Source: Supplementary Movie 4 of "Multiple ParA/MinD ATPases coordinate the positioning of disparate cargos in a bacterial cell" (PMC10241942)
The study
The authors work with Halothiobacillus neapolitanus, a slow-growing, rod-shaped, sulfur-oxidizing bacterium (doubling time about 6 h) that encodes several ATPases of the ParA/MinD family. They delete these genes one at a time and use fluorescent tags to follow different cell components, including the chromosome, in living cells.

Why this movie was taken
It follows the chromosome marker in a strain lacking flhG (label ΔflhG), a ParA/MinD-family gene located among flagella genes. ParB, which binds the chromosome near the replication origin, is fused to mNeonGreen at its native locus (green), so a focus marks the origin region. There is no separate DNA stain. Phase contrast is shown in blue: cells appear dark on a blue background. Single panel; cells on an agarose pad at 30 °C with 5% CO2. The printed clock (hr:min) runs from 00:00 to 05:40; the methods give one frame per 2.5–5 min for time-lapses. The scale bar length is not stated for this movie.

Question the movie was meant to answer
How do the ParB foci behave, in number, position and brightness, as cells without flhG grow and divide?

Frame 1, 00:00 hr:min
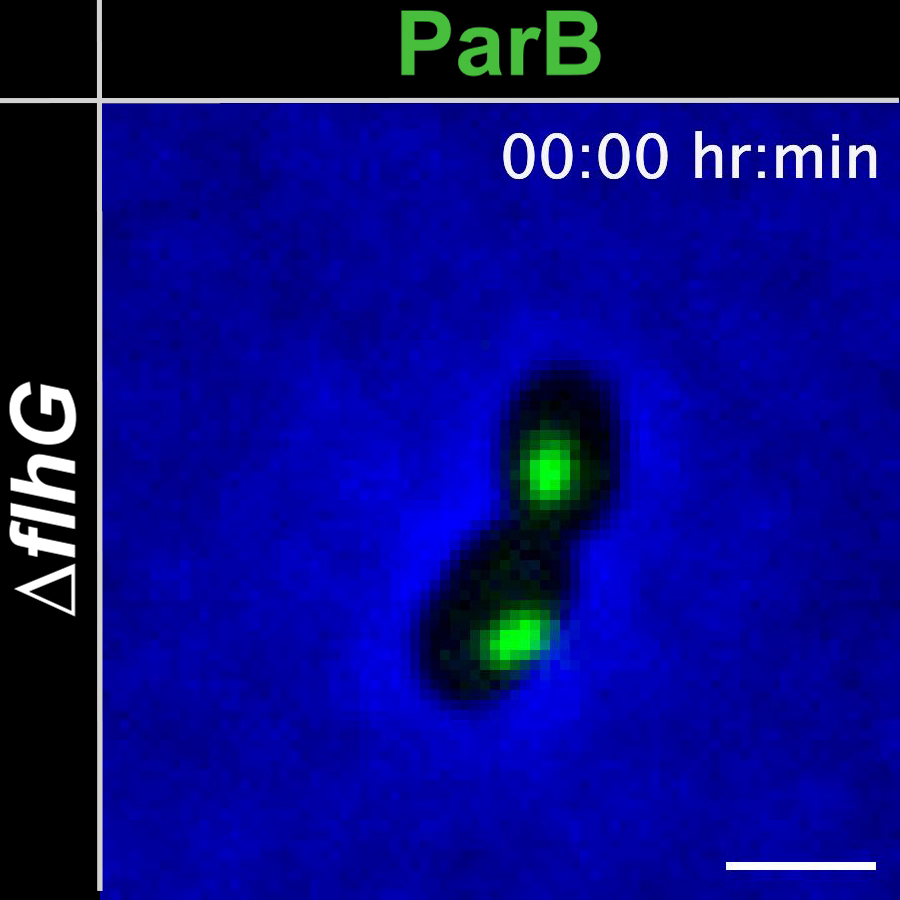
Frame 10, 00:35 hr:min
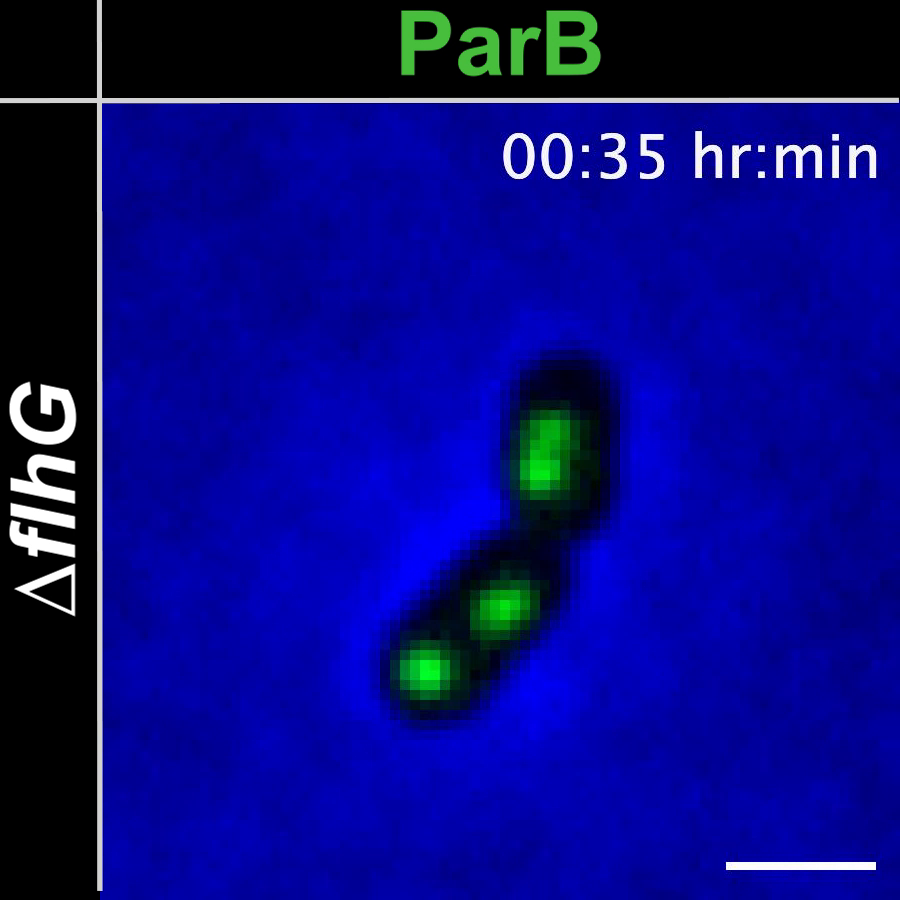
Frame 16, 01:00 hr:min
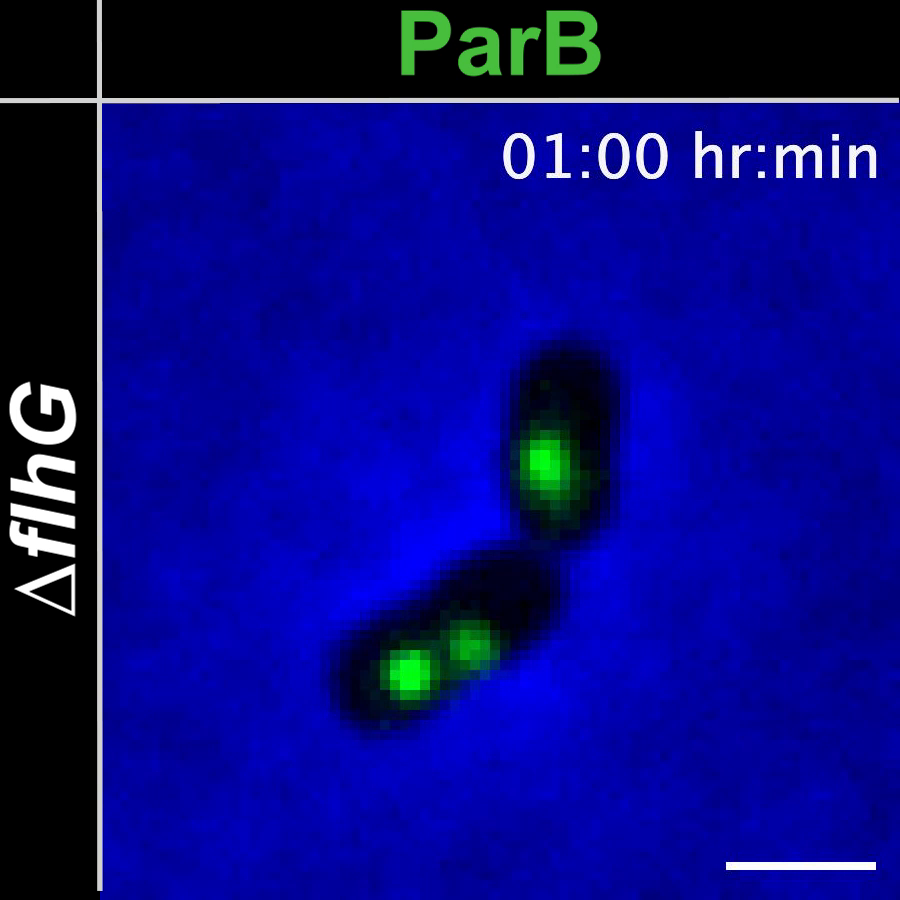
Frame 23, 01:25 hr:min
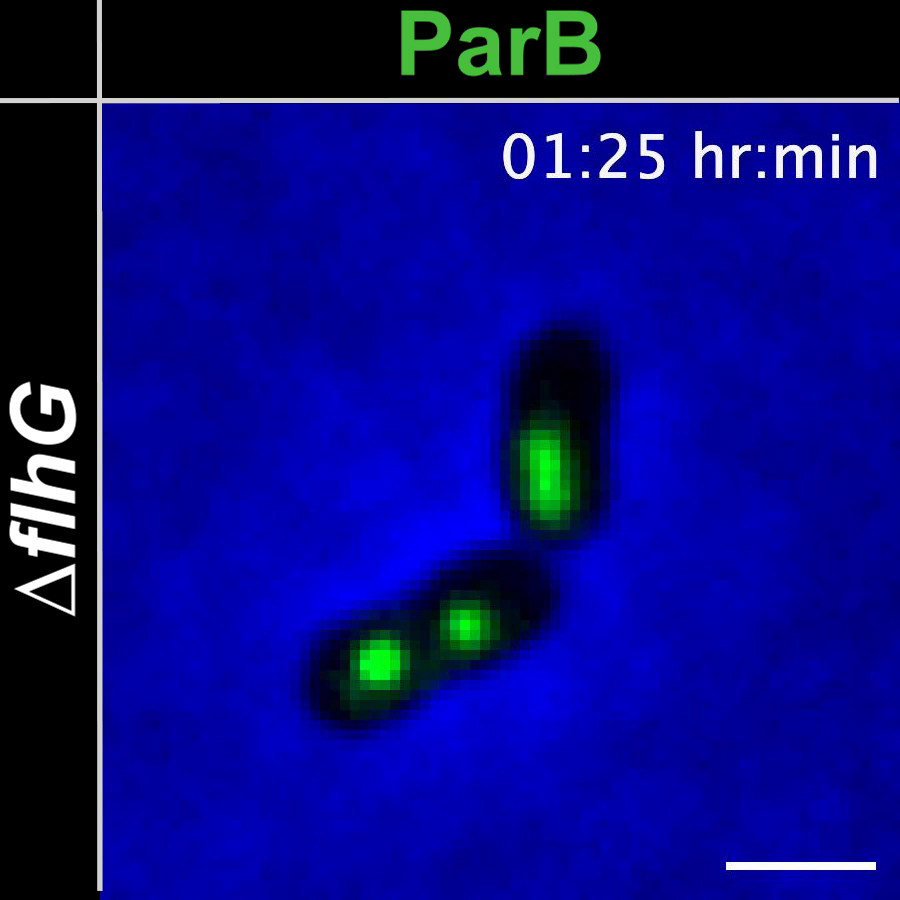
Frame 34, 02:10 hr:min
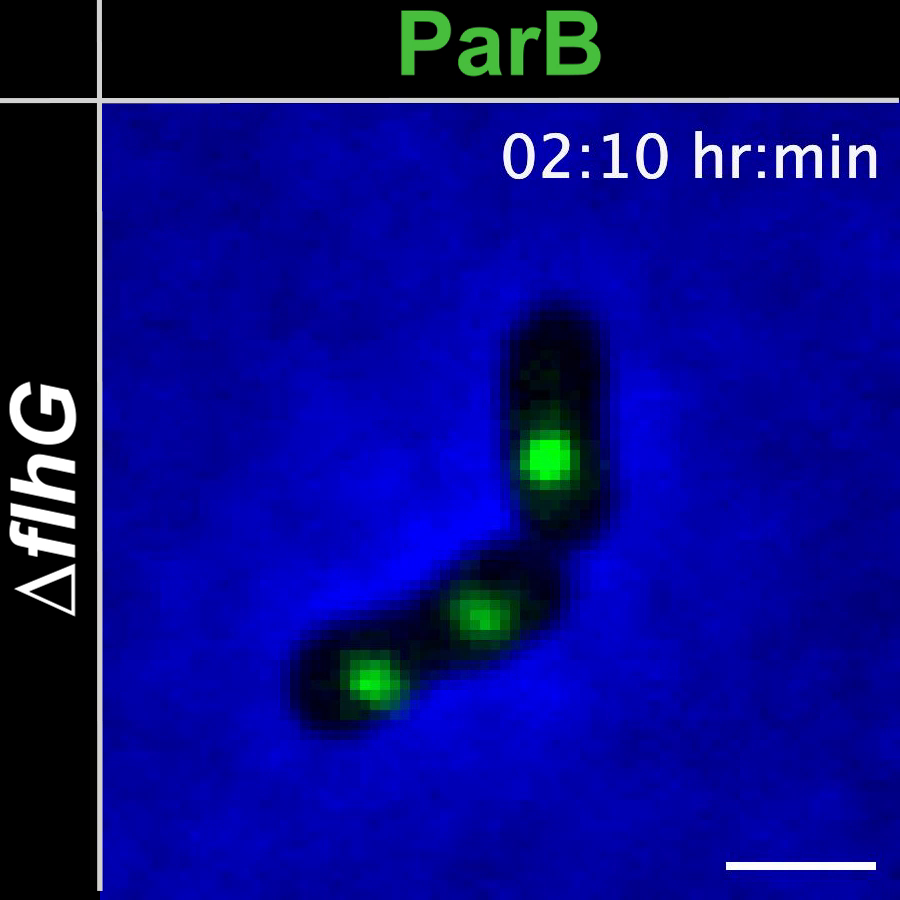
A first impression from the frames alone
A cell divides without resolving two origin regions, leaving one daughter with no ParB focus although its sister partitions normally. Seen: the upper sister has one bright ParB cluster that stretches repeatedly but never gives two lasting foci. A waist forms, a cleft opens at 04:35-04:40, and the outer daughter stays near background for the remaining hour. The lower sister, in the same genotype and chain, splits its focus by 00:20-00:35. Known: ParB marks origin regions, and cells usually separate origins before dividing. Inference: division here did not wait for a second separable origin. The cluster was moved actively, so failed origin duplication or failed sister separation fits better than failed transport. If FlhG had no role in the chromosome cycle, such cells should be as rare as in wild type. If they are enriched, FlhG may affect replication initiation or sister separation, as a ParA relative (Soj) does in Bacillus subtilis. This is one cell, and chance or stress on the pad could also explain it.

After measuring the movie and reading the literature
Cell divides with one origin focus, empty daughter
In bacteria lacking flhG, one cell divided before its chromosome-origin marker had separated into two, so one daughter got no marker; the paper itself reports this kind of event and uses this movie to show it.

Halothiobacillus neapolitanus marks its origin region with ParB, and a healthy cell splits that focus before dividing. The wild-type lineage in Movie 1 goes from one focus to two to four. The first reader saw a ΔflhG cell divide without the split and leave a daughter without ParB.

No DNA stain, second origin label or replication measurement accompanies this movie, so chromosome number and cause cannot be tested here.

The event itself is there, in 1 of the 2 starting cells. With repeats removed, the upper cell shows one cluster in 67 of 69 frames. The same kind of rule finds the lower cell's split at 00:20. The waist forms near the middle, 0.42-0.48 from the outer pole in 4 frames. The inner daughter snaps sideways at 04:40, and the outer one stays near background beside a bright neighbour.

Two measurements narrow the reader's account. A faint ParB body lies beyond the waist in all 7 unique frames from 03:25 to 03:55, then disappears. It could be DNA pulled back through the septum, as described for ΔparA, or stray ParB. Also, the lower cell's left product fades and becomes diffuse, so its sister is not normal throughout. The cluster makes large end-to-end moves before division, which speaks against failed transport, but an oscillation is not shown (p = 0.06).

The best reading is division with a single separable origin region. One unreplicated origin and two cohesive ones cannot be told apart. The display is clipped, and the upper cell's total green equals the lower cell's two halves together, which fits merged origins or a fixed ParB pool.

This is already in print. The movie's legend says anucleate cells form because longer cells have a single chromosome. The text adds premature division. Fig. 4 gives the population comparison the reader asked for: focus-free cells are about a quarter of ΔflhG and almost absent in wild type, long cells keep one focus, and focus intensity is unchanged. The authors told reviewers that a replication effect is almost certain but left it open. Related work links FlhG to division in Campylobacter and Borrelia and ParA to initiation in Bacillus.

Verdict: a real event, mostly well read, and reported by the source paper from this movie. Only the brief outer body, in one cell, is left over. A DNA stain with faster frames would decide what it is.

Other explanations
The chances overlap and need not sum to one.
1. Two replicated but cohesive origins, about 0.2 (inside the broad reading above). For: stretching, total green equal to a two-focus cell. Against: population intensities unchanged (Fig. 4c). Clipped brightness cannot decide.
2. Some ParB-bound DNA sat in the outer half at 03:25-03:55 and was pulled back or dispersed, about 0.2. For: faint body in 7 of 7 frames; spooling through the septum is described for ΔparA. Against: faint, diffuse, no DNA label; could be unbound or residual ParB.
3. Failed ParA-type transport, below 0.05. Against: large cluster displacements, unlike the static ΔparA focus.
4. Off-centre division as in ΔminD, about 0.05. For: about 38% of ΔflhG constrictions are not mid-cell (by eye, Fig. 4d). Against: waist at 0.42-0.48 here.
5. Bleaching or focus drift, below 0.05 for the outer daughter, because the neighbouring focus stays bright. It is not excluded for the fading left cell.
6. Chance or pad stress in one cell: not excluded by this movie, but the population data make a strain effect likelier.

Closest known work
PMC10241942 (source, opened in passages): nearest known; same strain, movie, event and inference. Left as new: only the transient outer body, in one cell.
PMC3228812 (opened, passages): ΔflhG Campylobacter jejuni makes minicells by polar division; that species lacks Min. Differs: not a one-origin, near-central division.
PMC13712777 (opened, passages): FlhG links flagella and division in Borrelia; cites the source paper. No origin-number defect in the passages read.
PMC7614844 (opened, passages): Bacillus ParA/Soj switches DnaA activity. A precedent for a ParA relative acting on initiation, not for FlhG.

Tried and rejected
Repeated frames creating false persistence: rejected after removing 18. A peak rule blind to splits: rejected by the lower cell and wild type. Brightness as an origin count: dropped, because of clipping and a possible ParB pool limit. A periodic oscillation: not shown (p = 0.06, 5-min sampling). Clearly off-centre division: not supported (4 frames). An FlhG link to replication outside this paper: none seen in search results.

